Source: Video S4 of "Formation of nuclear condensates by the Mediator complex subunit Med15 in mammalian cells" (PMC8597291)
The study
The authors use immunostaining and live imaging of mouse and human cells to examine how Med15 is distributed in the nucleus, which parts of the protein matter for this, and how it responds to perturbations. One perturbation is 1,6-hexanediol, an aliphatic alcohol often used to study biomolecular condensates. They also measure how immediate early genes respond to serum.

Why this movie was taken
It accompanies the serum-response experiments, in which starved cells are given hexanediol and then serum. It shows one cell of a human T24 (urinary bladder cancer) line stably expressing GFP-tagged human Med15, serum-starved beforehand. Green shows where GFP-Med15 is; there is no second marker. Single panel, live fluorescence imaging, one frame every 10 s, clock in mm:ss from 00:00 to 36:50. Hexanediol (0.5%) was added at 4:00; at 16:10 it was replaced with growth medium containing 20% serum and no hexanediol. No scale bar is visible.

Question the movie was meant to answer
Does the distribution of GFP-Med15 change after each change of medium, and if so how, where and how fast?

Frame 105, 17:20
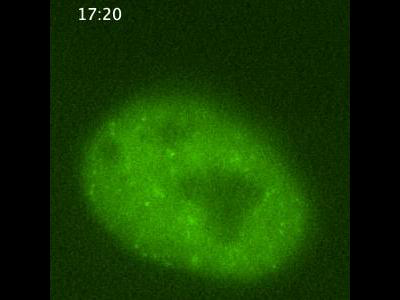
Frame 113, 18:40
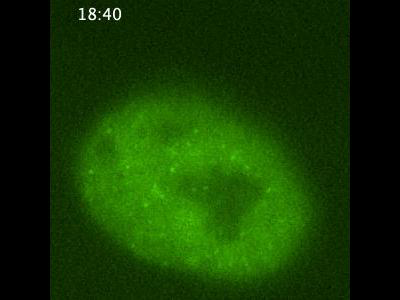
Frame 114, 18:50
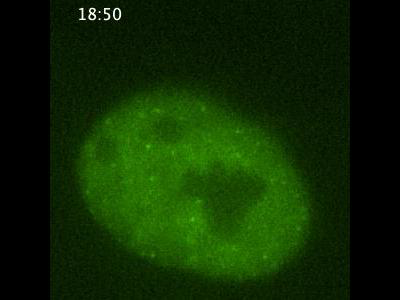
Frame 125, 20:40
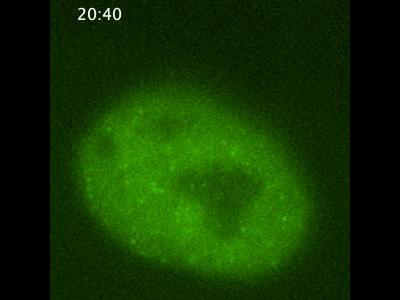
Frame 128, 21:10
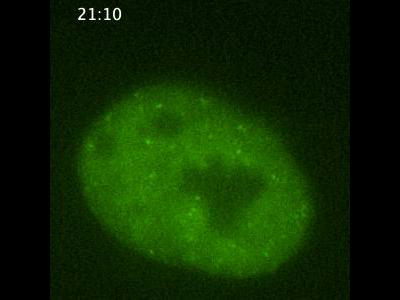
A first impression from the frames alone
Med15 puncta overshoot the starved baseline within one to two and a half minutes of washout plus serum. Seen: about 14 to 21 puncta stand out per frame before the drug and about ten just before washout. More than thirty are visible by 18:40 and 35 to 40 around 19:00 to 22:00, with a comparably sharp nuclear edge. Simple reversal of hexanediol should return Med15 to the starved level, not to about twice it. Inference: either serum signalling recruits Med15 to genes within minutes, or there is a rebound caused by removing the alcohol or by swelling. The two medium changes coincide, so this movie cannot choose between them. Focus is the main caveat.

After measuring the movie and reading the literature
Med15 dots return in excess after hexanediol washout
In the one starved cell that could be counted, small Med15 dots in the imaged plane came back after hexanediol was replaced by serum to between 1.4 and 2 times their starting number, and the source paper's own fixed-cell plot already shows such an excess at 30 minutes although its text calls it a return to normal.

Tests that would decide the cause cannot be run here: there is no starved cell washed without serum, no serum-only cell and no z-stack. What follows concerns one starved cell in one plane.

Med15 is a tail subunit of Mediator and forms small nuclear foci. This cell loses most of them in 0.5% hexanediol and regains them when 20% serum medium replaces the drug. The first reader saw more return than were there at the start.

The pixels agree. Net puncta average 21 before, 6-11 late in the drug, 35 by about a minute and a half after the change, 41 at 18:50-22:10 and 30 at the end. Two results narrow this. At the laxest single-frame threshold there is no excess. And no frame of the early peak matches the baseline in nuclear edge, nucleolar edge and nucleolar darkness together; 25 later frames do, with 30.7 puncta against 21.2. So about 1.45-fold is contrast-matched, while the twofold peak may be inflated by a flatter nucleus or less haze. Equal sharpness still does not prove the same plane.

In Video S1, a cell not described as starved and washed into growth medium, there is no excess: 39 before, 25-29 early, 33-34.5 later. Its baseline was sharper; blurred to match, it is 29.3 before and 29.5 after. The comparison is one cell against one.

The source paper already holds most of this. Its text says foci were "restored to pre-treatment levels", yet Fig. S15d plots about three times more Med15 foci after washout plus serum than in starved fixed cells. Fig. S16 shows this cell and another. Med1 also exceeds baseline after washout into normal medium without starvation, which the authors ascribe to brighter foci at a fixed threshold.

My reading is quick re-nucleation into many small foci once the alcohol leaves, perhaps strengthened by serum. This is inference. The absence in Video S1 speaks against a general rebound of Med15; the Med1 excess without a serum step, and an onset within 80 s when Pol II clusters at beta-actin peak 12.5 min after serum, speak against serum alone. Early-gene output is not raised by pre-treatment at 15-60 min with 0.5% drug and is delayed with 10%, so the extra foci show no sign of extra early-gene transcription. One large body fades in the drug and is not regained, but total signal is not constant and the body may have left the plane, so redistribution is only suggested.

The observation stands, the reader was right that the movie cannot separate causes, and the premise that reversal should return exactly to baseline is unsafe. New is the minute-scale course in one cell and the mismatch between plot and text.

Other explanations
1. Serum (or refeeding after starvation) recruits Med15: about 0.3 as main cause. For: excess in 1 of 1 counted starved cell, 0 of 1 cell in growth medium, and this contrast survives blur matching; fixed Med15 rises about 3x with serum. Against: onset at 30-80 s is far ahead of the Pol II cluster-lifetime peak at 12.5 min after serum at beta-actin; nucleus-wide; Med1 exceeds baseline without a serum step. No serum-only arm imaged.
2. Plane shift, flattening or less haze at the exchange: about 0.25 as main cause in this movie, and likely to inflate the peak. For: no peak frame is contrast-matched to baseline; nucleus shifts at 98; area +9%; nucleolar section 2285 to about 3000 px at a fixed intensity threshold; darker nucleoli; body lost. Against: 1.45x remains when three measures match; core and rim rise; fixed-cell counts agree. Perfect focus is stated for NIH3T3 imaging, not clearly for this cell. Matching sharpness does not prove the same plane.
3. Swelling: about 0.05-0.1. Area rises with puncta, but the Video S1 nucleus grows too (28.2k to 30.8k) without an excess.
4. Brighter foci crossing a threshold, the authors' own caution for Med1: spots are 18% brighter, so "more" and "brighter" cannot be fully separated.
5. Noise or bleaching: rejected at all but the laxest single-frame threshold; dark controls rise much less.

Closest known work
PMC8597291 (source, opened) is nearest: same excess at 30 min for endogenous Med15 (S15d plot) and for Med1 at 10-30 min (text, S1c); differs by 10% drug for 1 min, fixed cells, no minute course, unremarked for Med15. Left as new: a 30-80 s onset in one living cell, its absence in Video S1, and the mismatch of plot and text.
PMC8369800 (opened, passages): 1.5% hexanediol; MED1 and other puncta fall, reaggregate with 10-30 min exposure, and are "largely restored" 2 h after withdrawal. The small rise here before washout (6.2 to 11.2) resembles the reaggregation; no early washout time points in the passages read.
PMC4929003 (opened, passages): serum lengthens Pol II cluster lifetime at beta-actin, peak 12.5 min; other protein, one locus.
PMC10325960 (opened, passages): CPSF6 condensates re-form in the cytoplasm after hexanediol removal, so recovery need not reproduce the start.
PMC7898662 (opened, passages): 2.5% hexanediol effect on chromatin motion comparable to untreated around 90 min after washing.
PMC10366532 (opened, passages): reversible polycomb dispersal, no overshoot in the passages read.

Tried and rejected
- Triple contrast matching: no early-peak frame qualifies; narrows the focus-matched claim from 2x to about 1.45x, late frames only.
- Blur test: ordinary blur does not create the excess in the main movie, nor hide one in Video S1.
- Count above a multiple of the noise gave a weaker excess (about 12 to 18), since the noise estimate itself rises.
- Lax 0.07 single-frame threshold: no excess.
- Redistribution as a closed budget: total not constant (59.7 at peak, 52.0 at 163-199), so only suggestive.
- Large body leaving focus: fade is gradual at 09:10-11:20 with a mild edge loss (0.059 to 0.054); cannot tell dissolution from axial drift.
- Edge-width fit failed (NaN); a check returned nothing; neither used.
- Duplicate frames: none.
- Rim-only effect: rejected.
- Six literature searches showed no other Mediator overshoot in titles and abstracts; this is not proof of absence.

